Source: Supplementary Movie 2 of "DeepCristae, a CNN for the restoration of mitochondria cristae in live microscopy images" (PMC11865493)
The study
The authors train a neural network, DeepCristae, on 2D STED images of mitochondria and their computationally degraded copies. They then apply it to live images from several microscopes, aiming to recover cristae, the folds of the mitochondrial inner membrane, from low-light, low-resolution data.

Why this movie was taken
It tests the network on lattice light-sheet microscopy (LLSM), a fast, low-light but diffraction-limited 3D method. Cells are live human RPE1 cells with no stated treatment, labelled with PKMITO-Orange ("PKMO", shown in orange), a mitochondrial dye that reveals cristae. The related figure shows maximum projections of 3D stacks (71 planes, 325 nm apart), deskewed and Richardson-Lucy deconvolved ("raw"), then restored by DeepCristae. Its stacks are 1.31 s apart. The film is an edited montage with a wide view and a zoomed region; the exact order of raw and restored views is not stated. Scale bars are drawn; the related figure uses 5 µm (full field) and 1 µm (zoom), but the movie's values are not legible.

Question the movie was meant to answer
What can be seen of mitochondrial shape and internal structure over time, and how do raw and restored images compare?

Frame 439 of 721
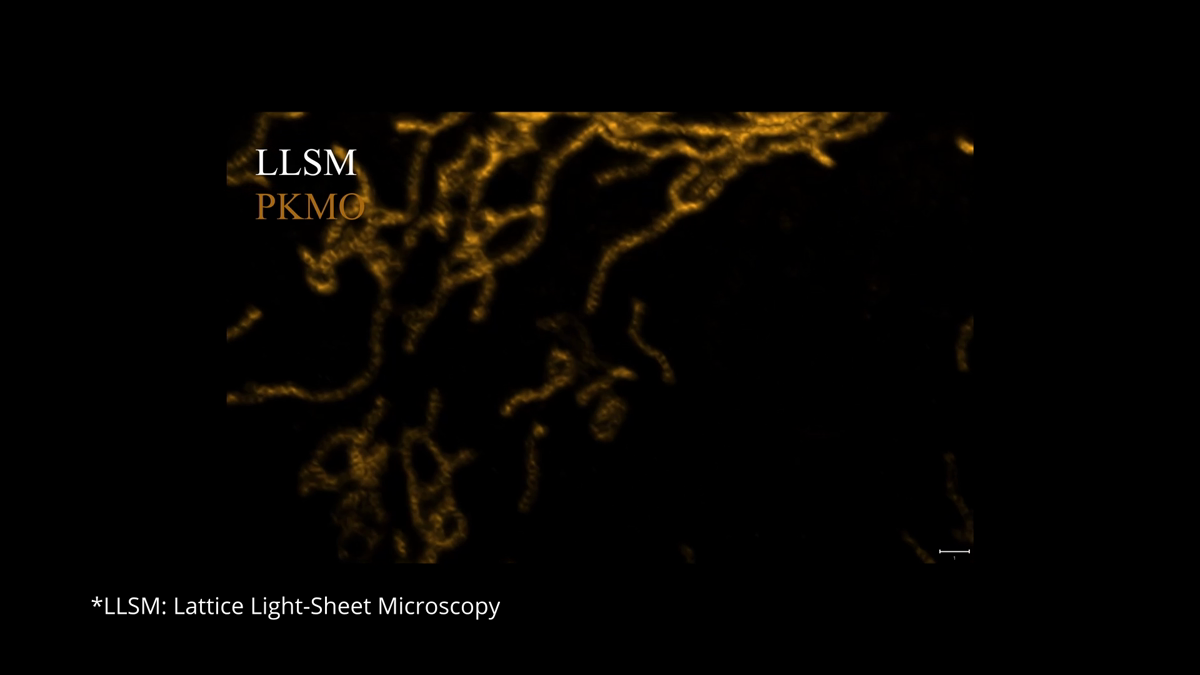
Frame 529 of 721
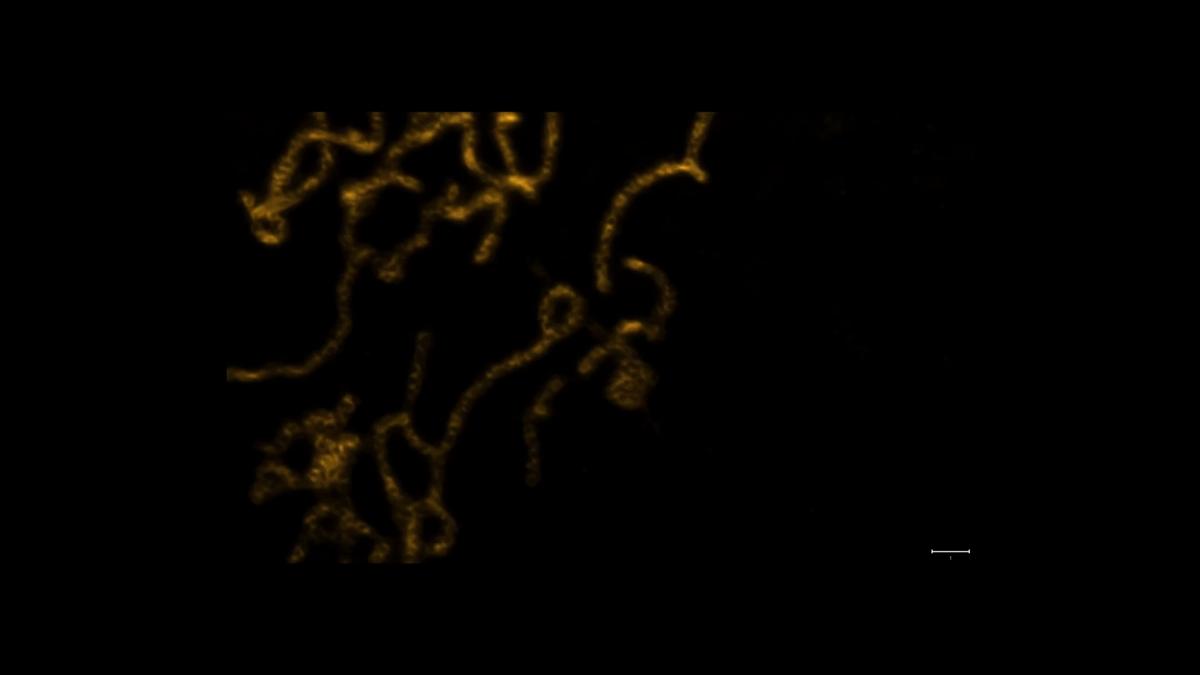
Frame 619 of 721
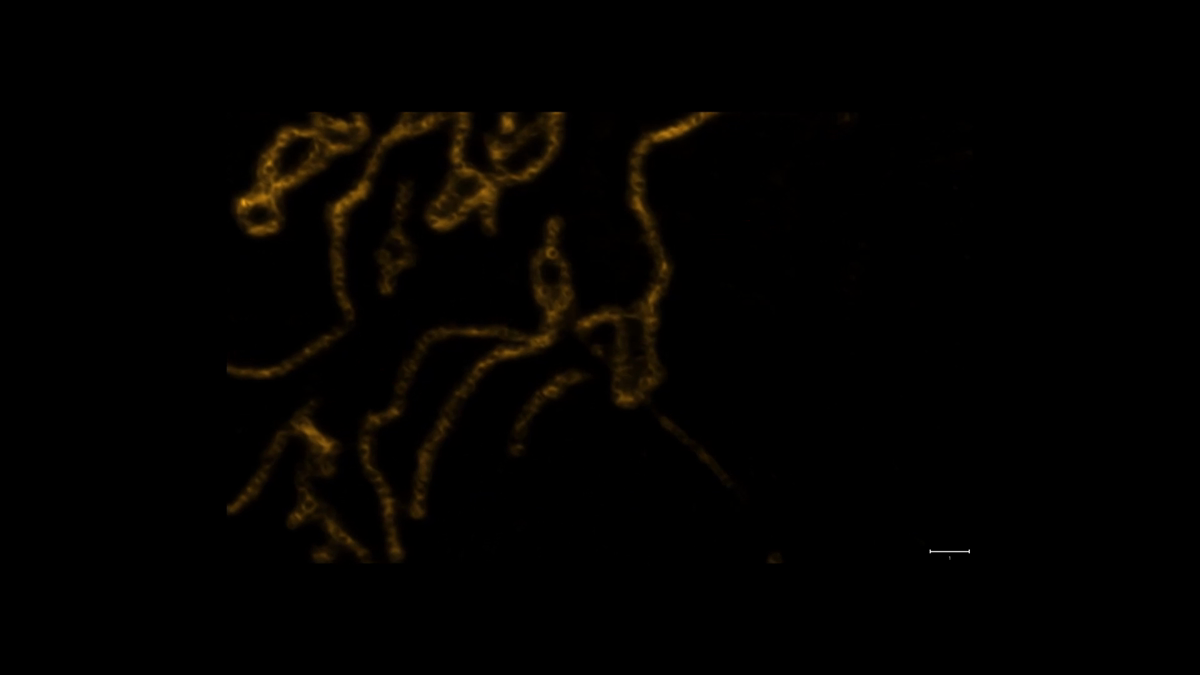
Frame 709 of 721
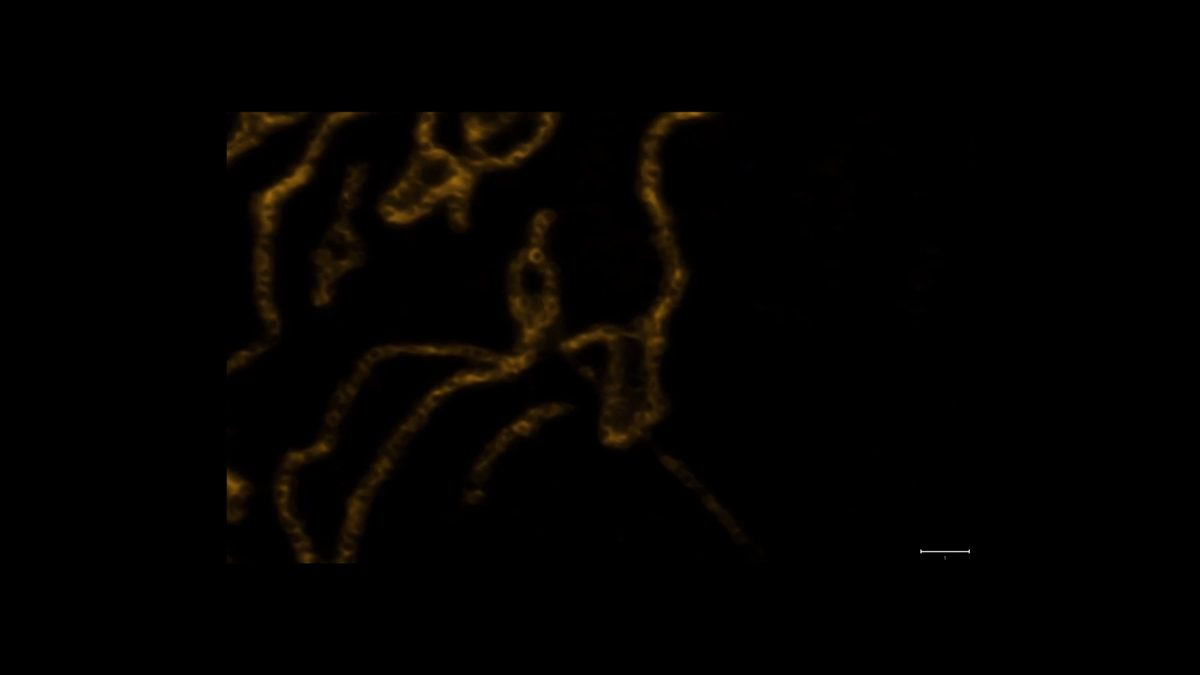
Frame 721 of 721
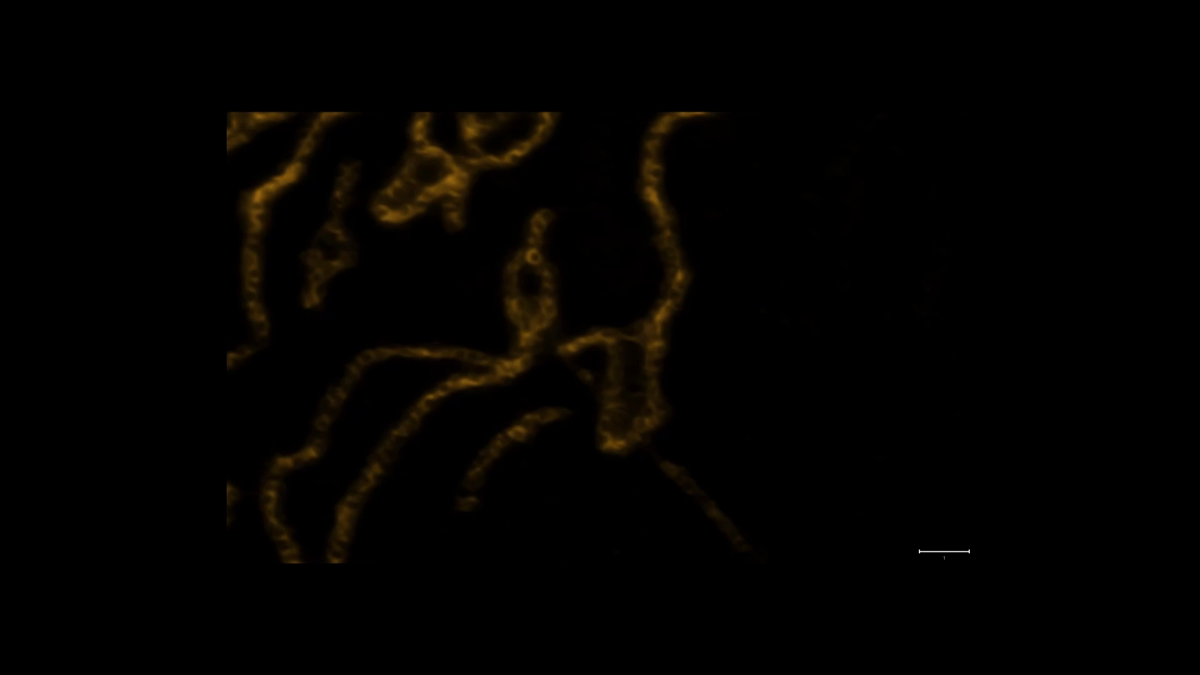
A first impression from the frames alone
A broad, banded mitochondrion opens into a ring, then becomes a U-shaped, laddered body while its neighbours remodel. Frames: the oval has bands across its width at 494-529, a hollow ring at 556-577, and a broad U with two walls and faint cross-bands at 618. After 603 the view is held, so 618-721 is one sample. Notes 17-19 describe the bands, the loop and the U separately but not as one fast sequence of shapes. Inference: a flattened or cup-shaped mitochondrion could be opening and tilting, a bent tubule could be unfolding, or a swollen region could be losing material to its new connections. Known: mitochondria can take ring or cup shapes, often under stress, but the nearby tubules do not fragment here. The bands span the whole width of the broad body, so it is a good place to ask whether cristae rearrange as the envelope changes shape. A projection cannot separate opening from rotation.

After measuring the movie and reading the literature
A looped mitochondrial tubule loosens, mimicking a remodelling oval
In one cell, what looks like one wide striped mitochondrion opening into a ring and then a U is more likely an ordinary thin tubule in a tight loop that loosens, and the stripes on the wide stage are not reliable internal folds.

The shapes are real, but they rest on one object in one cell, and the test that would prove its topology, tracing it through the unrestored live stacks, could not be run. In an untreated RPE1 cell a compact oval sits below the free end of a long tubule. It stays oval for roughly a minute and a half, becomes a clear ring for a similar time, and in the last three kept live frames is a U. Everything after frame 603 is a held image.

My preferred reading, at about 65%, is a tight loop of ordinary tubule that loosens. The hole is not new at the ring stage: it appears in 10 of 29 oval frames, about six pixels from where the ring's hole later sits. The same measure is above threshold in 28 of 29 frames for a permanent ring next door, and zero in two tubule windows. The unrestored start view shows two lobes and a cleft. The ring's wall is 12-13 pixels wide, like the adjacent tubule, while the oval is 30-42. The arms run by eye into tubules on the left and right.

Some results count against it. In 19 of 29 oval frames there is no clear hole, although two strands in an oval this wide should leave a gap, so tilt or overlap must contribute. The top looks open at 545-549, but the hole measure of 0.44-0.66 says it is dim rather than plainly open. A flattened sheet or cup is not excluded. Pulling by neighbouring tubules and true fusion are inferred, not tested.

The bands are a poor basis for asking whether cristae rearrange. The authors say that over-wide mitochondria gain patterns resembling cristae, and their supplement shows false structures in oval nuclei. This oval is 2.3-3.3 tubule widths across. Its bands correlate at 0.59 after two frames against a null of 0.45, and 0.47 against 0.42 after eight. They therefore persist a little at short lags, and fast real movement could also erase them; their origin is inferred.

Fig. 7f shows this neighbourhood but crops just above the object, and the text mentions only well-known fusion and fission. The nearest paper opened describes ring-like mitochondria after uncoupling that are mostly indented spheroids; donuts and lassos are named as known shapes elsewhere. None of three other movies showed a match on sampled frames. What remains is one untreated example and a caution: close strands of a loop may be restored as one broad, banded mitochondrion.

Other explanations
1. A fixed ring or loop that only tilts (about 15% alone; tilt probably contributes). For: the hole flickers, absent in 19 of 29 oval frames, and area changes little. Against: the outline becomes a U at 599-603, which a rigid closed ring cannot do.
2. A genuinely flattened or cup-shaped body that opens (about 10%). For: the oval is filled in most frames; such bodies can look like rings. Against: one-tubule-thick ring wall, cleft in the unrestored view, arms continuous with tubules by eye; nearby mitochondria are not rounded.
3. Two overlapping mitochondria sliding apart (about 7%). For: two lobes in the unrestored view. Against: the later curve round the bottom of the ring is continuous.
4. A swollen body losing material to new connections (about 3%). No step in area accompanies opening, but a projection cannot measure volume, so this is untested.
5. Pure restoration artefact for the shape change: unlikely. The unrestored panels of Fig. 7f show the neighbouring ring and loops, but not this object, so the check is indirect. Retained for the bands.

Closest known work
Nearest opened: PMC5762872 (passages). After CCCP, mitochondria look ring-like in light microscopy, but EM shows most are indented spheroids without a true hole, formed within 10 min. Same: a ring appearance from a body whose 3D shape is ambiguous. Differs: uncoupled cells, and tubules shorten into globules rather than a loop loosening.
PMC12211560 (opened, passages): sphere-to-tubule model linked to cristae, with PKMO STED in HeLa; names donuts and lassos as known shapes. Differs: no time sequence of a loop.
Not opened (abstract only): PMC12377718, hypoxia and lasso or donut mitochondria; PMC9907107, PKMO STED; PMC7478960, motor-driven tubulation.
Left as new: only one untreated example of a compact oval-to-ring-to-U change over about 160 s, and the caution that its bands should not be read as cristae.

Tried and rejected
Scale-bar length was not recovered from the decoded pixels, so sizes are in pixels or tubule widths. Summed brightness was not used as volume, because these are maximum projections with display scaling. A first texture test on tubule windows gave 0.71-0.91 but lacked matched nulls and its windows were not checked for moving edges, so it was dropped; a check replaces it. Its ring-stage control includes coarse walls, so it is not a like-for-like test of bands. Other movies were searched by sampled frames only. The unrestored profile line runs off the oval's centre, so it is only supporting evidence. Not run: plane-by-plane tracing and rerunning the network on a synthetic loop (no stacks or weights available here).

